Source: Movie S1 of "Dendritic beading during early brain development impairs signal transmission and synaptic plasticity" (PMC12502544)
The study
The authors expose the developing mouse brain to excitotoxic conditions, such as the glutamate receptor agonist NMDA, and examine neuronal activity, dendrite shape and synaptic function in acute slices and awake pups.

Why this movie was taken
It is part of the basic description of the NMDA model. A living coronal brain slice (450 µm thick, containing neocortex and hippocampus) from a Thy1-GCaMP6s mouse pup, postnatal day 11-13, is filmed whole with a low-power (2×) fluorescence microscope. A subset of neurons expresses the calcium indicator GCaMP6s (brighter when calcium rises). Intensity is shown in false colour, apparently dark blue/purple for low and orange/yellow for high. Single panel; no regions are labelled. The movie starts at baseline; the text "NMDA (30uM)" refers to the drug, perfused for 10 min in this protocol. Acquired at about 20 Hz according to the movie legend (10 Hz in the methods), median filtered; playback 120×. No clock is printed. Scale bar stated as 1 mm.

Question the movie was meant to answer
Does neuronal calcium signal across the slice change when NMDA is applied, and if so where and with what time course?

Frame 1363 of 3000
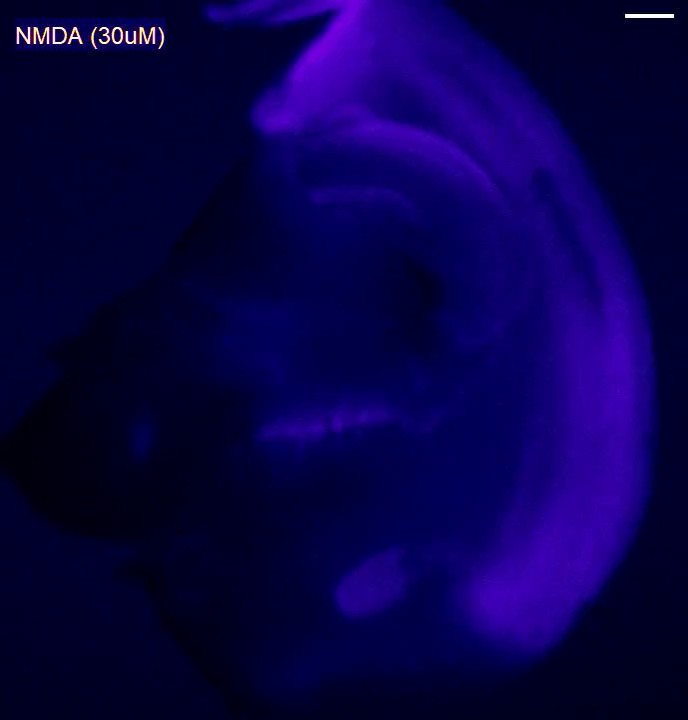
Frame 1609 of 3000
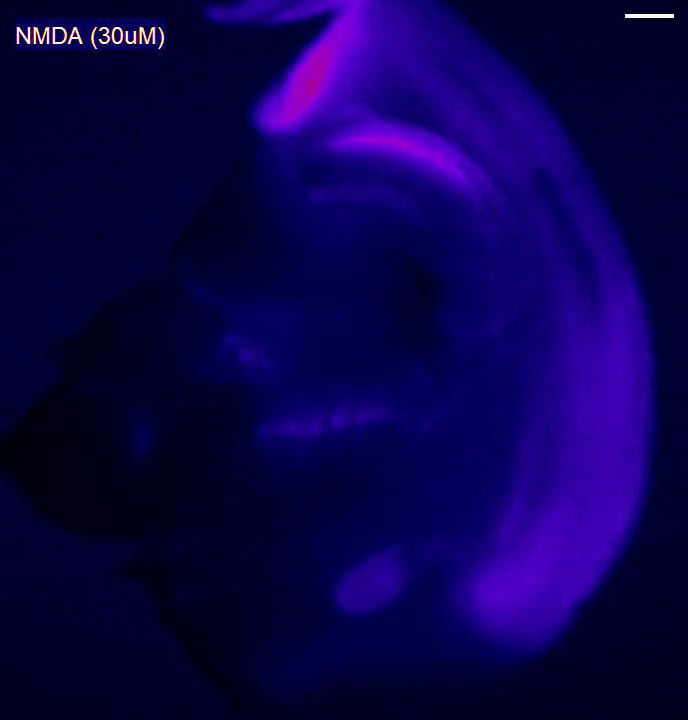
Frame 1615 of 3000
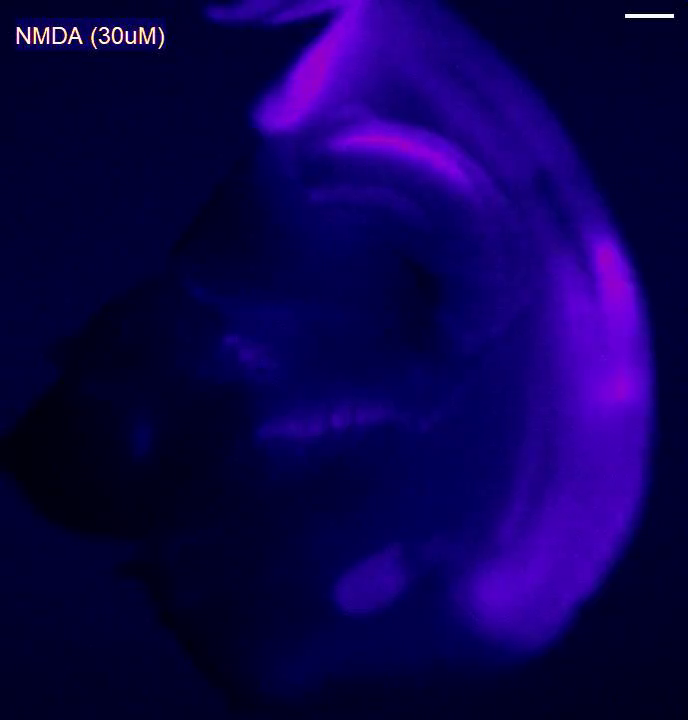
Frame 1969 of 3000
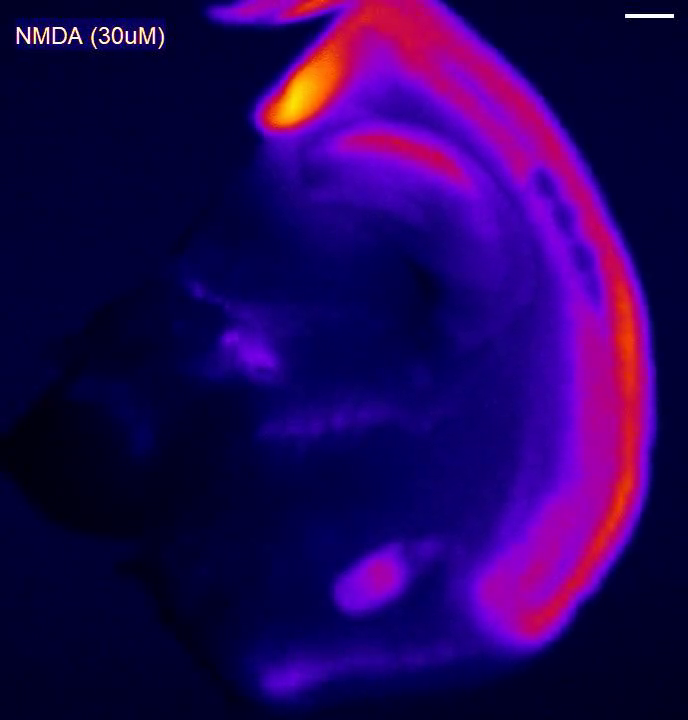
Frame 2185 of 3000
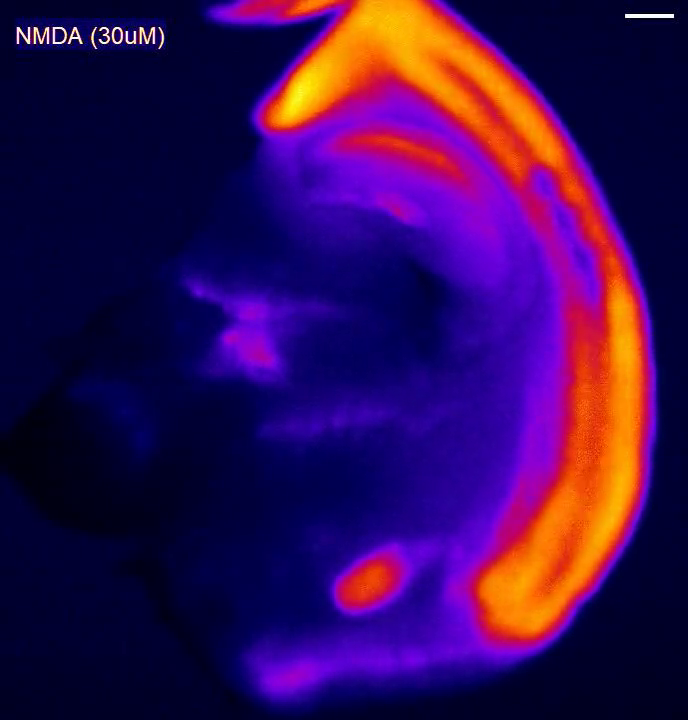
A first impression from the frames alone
A thin deepest-layer strip loads with calcium early, separately from the bulk of lateral cortex. Seen: in the close-ups from about 1609 to 1882 a thin line runs parallel to the inner edge of the lateral and ventral mantle. It is hardly distinguishable at 1540 and is already present while the superficial lateral cortex is still only bursting transiently. It stays visible at 1626 and 1797, when the lateral burst has largely faded. Later (2310 onward) a corresponding inner strip sits at an intermediate level below the bright cortex. Known: layer 6b, the remnant of the subplate, lies in such a position and is still present in the second postnatal week. Inference: layer 6b neurons, or claustrum and endopiriform neurons ventrally, may be among the earliest cortical cells to load under NMDA. The notes recorded only a step in the deep ventral layers at about 1606. An early deep-layer population would matter for developmental excitotoxicity.

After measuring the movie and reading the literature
Thin deep strip responds more than neighbouring cortex
In one mouse-pup brain slice given NMDA, a thin, already visible strip at the inner edge of the side cortex shows a larger early calcium step than the deep layer beside it, mainly because it reacts more strongly to a network burst rather than because it starts clearly sooner.

The strip is real, but it is a standing structure with a larger response, not clearly a population that loads first. What could not be tested comes first: there are no markers, no cells resolved, no raw data, one slice and one drug application, and the other movies are close-ups that cannot show it. Cause and cell identity are therefore open.

Seen: after converting the false colours to intensity and straightening the lateral cortex, a ridge runs along the inner border of the lateral-ventral mantle, already present in the baseline average. Drift is at most 0.25 half-resolution pixel. Its excess over both flanks is +3% at 1541-1581, +68% at 1606-1616 and +142% at 1736-1796, whereas the deep layer beside it is at dF/F 0.35 by then. Per position the excess exceeds 5 SD in 3 of 11 at 1606-1616 and 9 of 11 at 1736-1796.

Timing depends on the threshold. The strip passes 20% and 30% before the deep layer at 11 of 11 positions. At 5% it leads in 8 and ties in 3, half of those leads being one or two sampled frames; at 50% it leads in 5, ties in 3 and trails in 3. Strip, gap and deep layer mostly step together in the event around 1601-1611, and the strip steps higher. Positions are not independent samples, because they come from one slice.

Two results narrow the finding further. Keeping calcium after that event is not special to the strip: the gap keeps as much. And in the event at 606-611, just after the drug label, the strip excess rose 91% and recovered to +6%, so strong recruitment does not need NMDA loading. CA1 rises earlier, and superficial cortex reaches 20% earlier at 6 of 11 positions and 50% earlier at all 11.

Identity is inference. An artificial ridge of equal strength placed under dorsolateral cortex would have been seen in both event maps, and none of that size is there at 6 of 6 arcs. That favours claustrum/endopiriform (about 45%) over a continuous layer 6b, though a silent dorsal strip is not excluded. Capsule axons and glare on a fixed band remain possible.

The paper's Fig 1C faintly shows the strip but plots only S1, CA1 and ACC; Fig 6 has no whole-slice view. The nearest opened result is layer-ordered depolarization in barrel cortex slices (PMC5736969). What is left as new is a single example at a different site, of modest interest.

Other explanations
1. Layer 6b/subplate (~15%). For: position; persistence of layer 6b (a check abstract). Against: an active strip of equal amplitude would have been found dorsally and was not (6 of 6 arcs). A regional difference in layer 6b activity would still fit.
2. External-capsule axons of active cortical cells (~20%). For: position, and rise together with cortical bursts. Against: the one striated fibre-like structure does not rise (-0.05 vs strip +0.45 at 1736-1796), but it may be a different axon system, so this is weak; it also rose by 0.23 raw at 606-611.
3. Fixed labelled band made more visible by light from bright neighbours (~17%). For: baseline band; gap and strip share the onset (10% crossing within 0-10 frames in 11 of 11) and persistence. Against: excess over both flanks more than doubles while deep layer rises ~35%, and strip reaches 20% before gap in 11 of 11.
4. Movement, focus, display scaling (~3%): shift <=0.25 half-px.
As a claim about mechanism, 'a specially NMDA-sensitive earliest population' is disfavoured (~8%): CA1 and most superficial positions come first, and the strip was already strong in the 606 event.

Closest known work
Nearest opened: PMC5736969 (passages): anoxic depolarization in rat barrel cortex slices starts in layer 4 and spreads. Same: layers of one slice depolarize in different order. Differs: oxygen-glucose deprivation, optical intrinsic signal and LFP, no deep strip in passages read. What is left as new: one example, in a P11-13 mouse slice under NMDA, of a strip at the inner border with a larger early calcium step than adjacent deep cortex.
PMC12502544 (opened): the same slice, strip not discussed.
PMC10816976 (passages): claustrum/endopiriform degeneration after early-life status epilepticus; few or no degenerating cells at P12, which argues against special vulnerability at this age.
PMC4177405 (passages): GP4.3 expression by region; layer 4 not labelled; claustrum and layer 6b not in the table rows read.
PMC10516558 (passages): layer 6b review; possible shared origin with claustrum.
PMC11232372 (abstract only): calcium loading in neonatal GCaMP6s slices after slicing trauma.

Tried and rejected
My own earlier reading that the strip uniquely fails to recover was rejected: the gap keeps as much signal. Onset at 1540 and 'earliest cortical cells' rejected. A uniform 5-19 SD signal was an overstatement from wide bins: per 10-px position, 3 of 11 exceed 5 SD at 1606-1616. Strip minus gap was dropped as a late measure because blur makes it negative after ~1966 in places. Scripts that failed and were redone: checks, first part of 18. The a check printout was cut off, so the last dorsal arcs of the 1736-1796 injection test are not reported. Nine literature searches gave no report of such a strip.

